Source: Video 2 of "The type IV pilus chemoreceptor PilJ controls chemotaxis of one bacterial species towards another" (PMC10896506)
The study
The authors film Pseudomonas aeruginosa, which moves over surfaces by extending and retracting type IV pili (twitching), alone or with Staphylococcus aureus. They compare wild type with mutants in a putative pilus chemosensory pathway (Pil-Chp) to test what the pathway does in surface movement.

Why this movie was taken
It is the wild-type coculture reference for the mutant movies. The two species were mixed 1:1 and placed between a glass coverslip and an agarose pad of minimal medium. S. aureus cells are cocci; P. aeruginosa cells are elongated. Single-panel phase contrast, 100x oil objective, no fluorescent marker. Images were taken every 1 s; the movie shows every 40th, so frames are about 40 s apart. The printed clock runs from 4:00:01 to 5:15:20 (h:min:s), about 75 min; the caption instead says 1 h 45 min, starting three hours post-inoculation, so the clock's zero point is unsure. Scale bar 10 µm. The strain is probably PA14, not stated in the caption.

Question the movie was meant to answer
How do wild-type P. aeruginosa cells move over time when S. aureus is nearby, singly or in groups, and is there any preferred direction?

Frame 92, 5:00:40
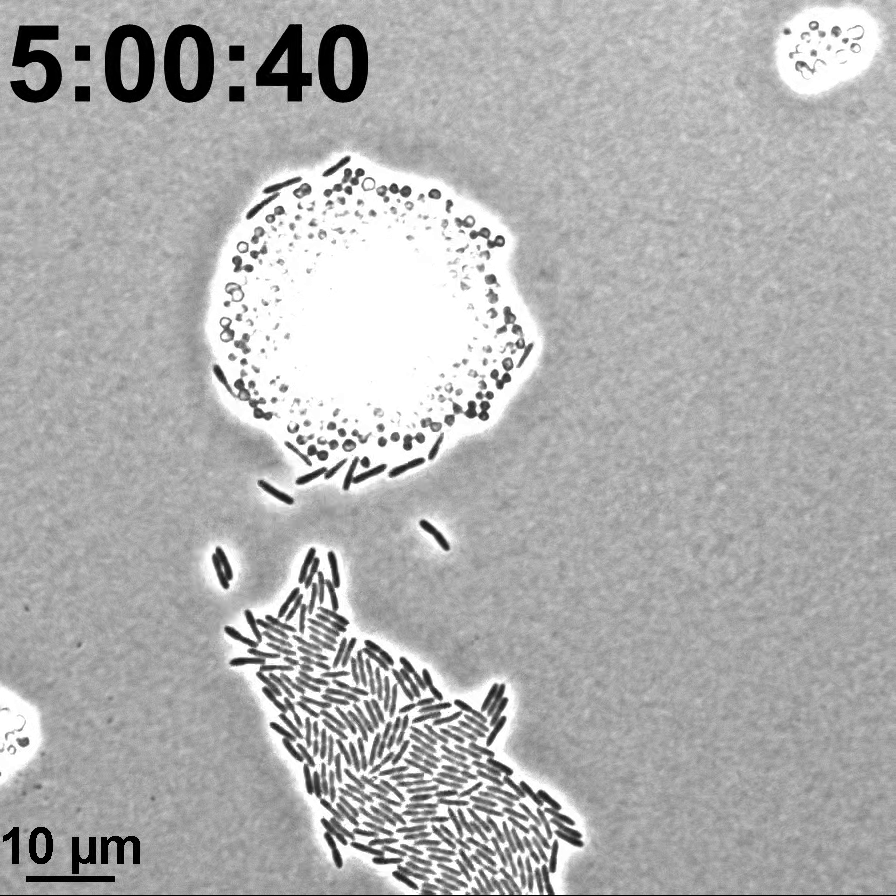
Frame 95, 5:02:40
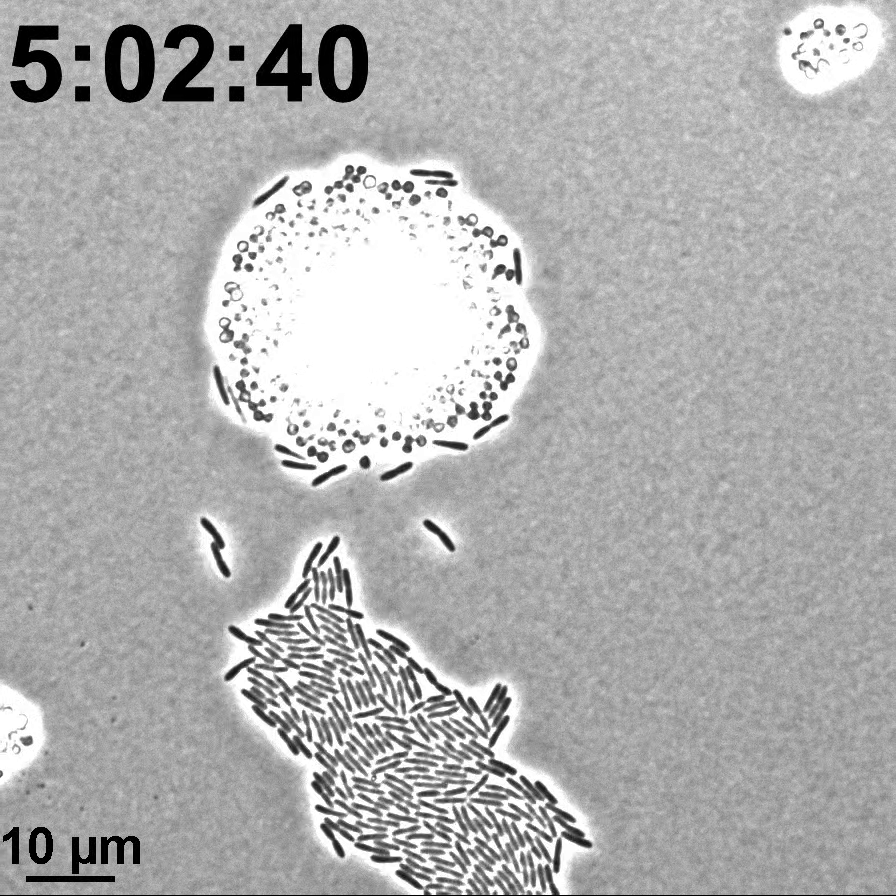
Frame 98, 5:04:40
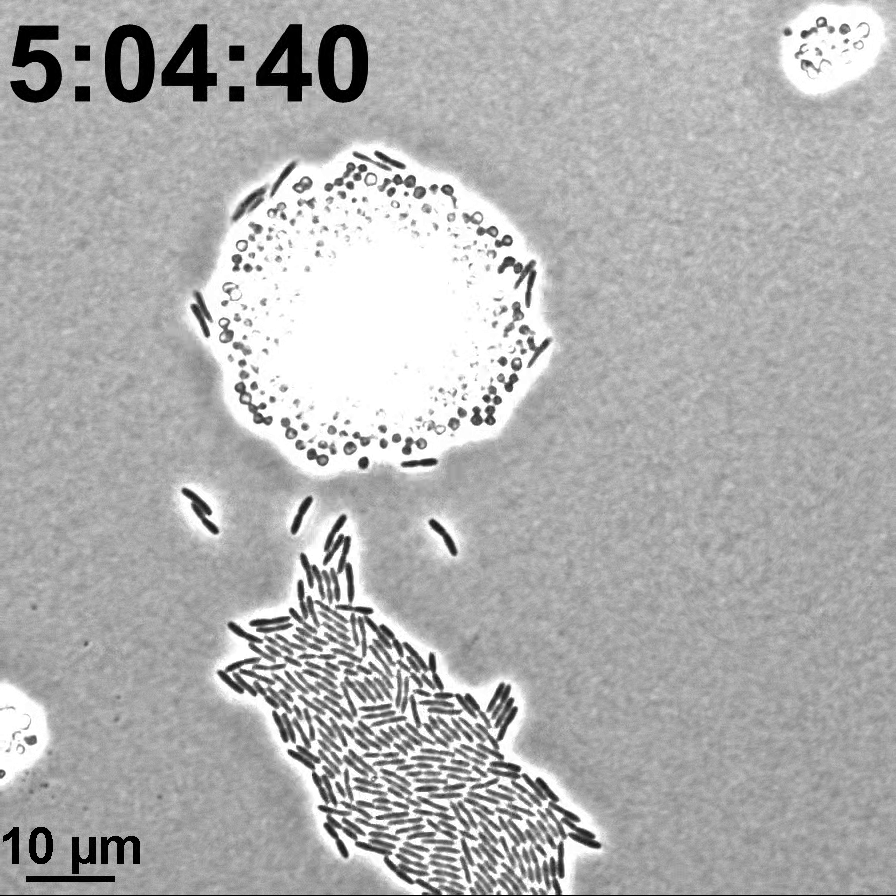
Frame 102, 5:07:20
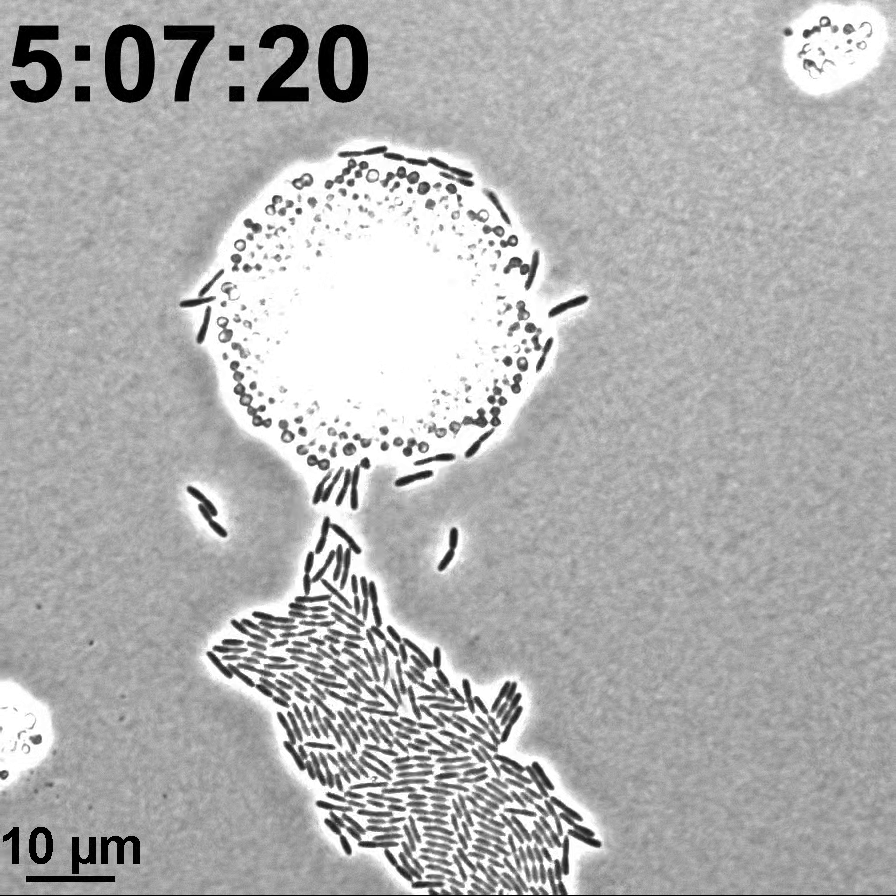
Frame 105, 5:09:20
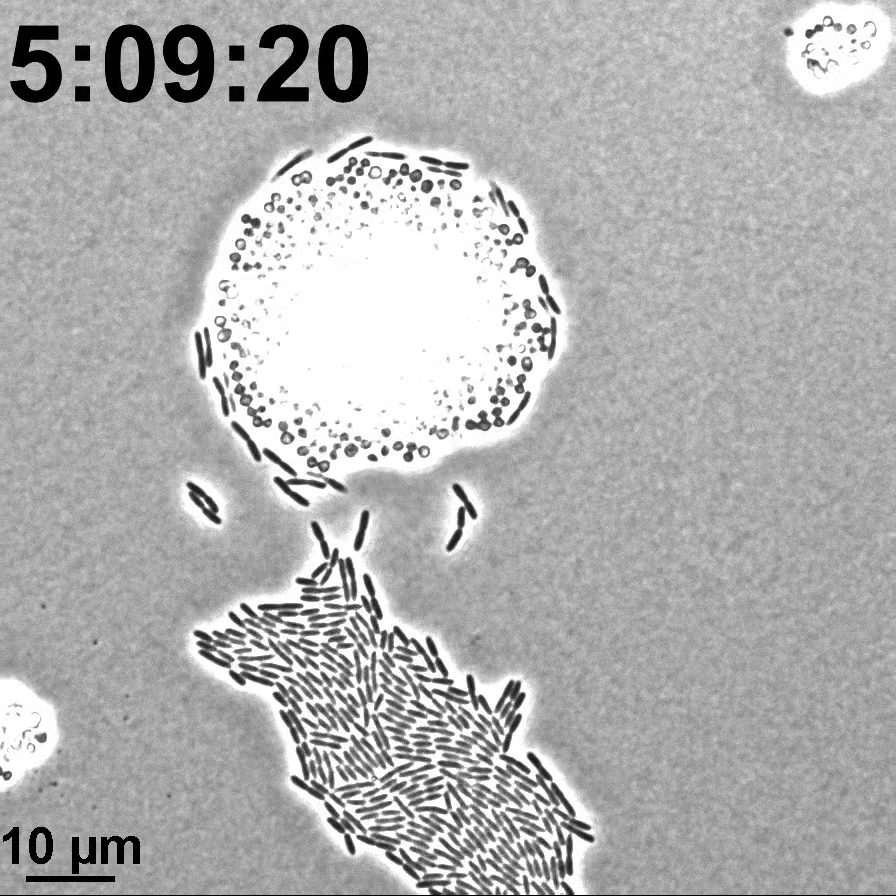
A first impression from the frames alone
Rods back off the coccal rim and appear to return, so the rim is revisited rather than a trap. Seen: a rod stands end-on at the near rim at 5:03:20 and lies about 4 µm out at 5:04:40 while the raft's tip rods stay put. Another leaves the rim to lie beside the lone rod at 5:09:20. Rods jut from opposite flanks at 5:06:40-5:07:20 and are flat or gone soon after. Inference: excursions of a few µm followed by return suit reversal when moving away from a signal, which would retain rods without firm adhesion. Cell identities are uncertain at 40 s.

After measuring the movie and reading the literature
A few rods leave the coccal rim, then return
In one movie, three rod-shaped Pseudomonas were seen a few micrometres off the edge of a Staphylococcus colony they had reached; a return is well supported for one and probable for two, and the cause was not tested.

The test that would decide the reader's explanation, reversal rate against radial heading, cannot be run on frames 40 s apart. What can be judged is whether rods leave the S. aureus rim and return.

In one wild-type movie I found three candidate departures from the near rim. A return is well supported in one and probable in two. The strongest lies before the reader's window: at frames 77-79 only three rods are off the raft. One stands 3.3 µm out at frame 78, pointing radially, and three are at the rim a frame later with the gap empty. That count is by eye. In the reader's main case, frames 96-100, a rod's centre moves from 0.2 to 4.2 µm out while the raft tip stays put in the first outward step. It then sits at 3.4 µm and is gone at frame 100, when a similar rod lies at the rim. The third is the visitor to the parked rod at frame 105. The flank events are narrower than reported: rods jut and later lie flat, but none of 155 rod-frames lay more than 3.5 µm out. Four other gap rods could not be assigned to either direction, and the parked lone rod, of unknown origin, stayed out for over 12 minutes.

The cause is untested. Twitching P. aeruginosa do reverse more when moving away from an attractant. Against this, the source paper reports rare reversals, not significantly different between wild type and ΔchpB, and rods parked about 8 µm out did not home for over ten minutes. Rim rods lie mostly along the rim and keep moving, which also suits a wedge of liquid around the thick colony, though no inert mound was filmed.

None of the four other movies opened shows a clear departure and return. In ΔchpB one rod left the flank and did not return. That argues against purely physical trapping, but it is one rod beside a smaller colony, and later rods there may be arrivals.

The group's earlier paper already describes surrounding and exploring the colony and likens it to Myxococcus, kept near prey by reversals. What is left as new is only the short off-and-back move. I viewed Figs 1 and 2 and searched the reviewer attachment; Figs 3-6 and S1-S3 Figs were not opened, so a plot there could bear on this. The authors' 1 s frames, with replicate wild-type and ΔchpB movies and inert mounds, would settle it.

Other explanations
Mistaken identity or arrivals from the raft: about 15% for all three events together, higher (about 30-35% each) for the returns in events 2 and 3. For: rods move about half a body length or more per frame. Against: the count of three in frames 77-79 and the static raft tip in frames 96-97.
Compression or blending artefact: under 3%. Faint ghosts exist, but the key rods are sharp and haloed.
Colony growth overtaking a static rod: under 5%. Rods move 2-5 µm per frame; the rim moves a few µm over tens of frames.
Passive levering by neighbours: about 20% for flank juts; unlikely for frames 78 and 98, where the rod is free.
Firm adhesion to cocci: 10%. Against: rim rods keep moving and some come off.

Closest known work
Nearest: PMC6910820 (opened), same system: single cells move to, surround and explore the S. aureus colony; the Discussion recalls that pili-dependent reversals trap Myxococcus near prey and calls the P. aeruginosa behaviour similar. Left as new: only the observed 2-4 µm departures and returns at the rim.
PMC11371657 (opened): twitching cells reverse more when moving away from succinate and less when moving towards it. Same proposed mechanism, but a defined gradient and no coccal colony.
PMC11389416 (opened): invasion of S. aureus needs pili; no off-and-back moves in the passages read.
PMC8460266 and PMC12632253 (abstract openings only): Myxococcus motility arrest at prey contact; Pil-Chp review.

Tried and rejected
Automatic linking for reversal rates: not usable, since rim rods have a median nearest-rod distance of 1.8 µm per frame. Near-side distances after about frame 101: discarded, since the colony and raft masks merge. S1 monoculture edge as a no-target control: lone rods mostly stay put and there is no coccal rim. S17 as a signal-blind control: no rods on the coccal rim in the frames viewed. S8: rods off the rim, but not followable at this interval.

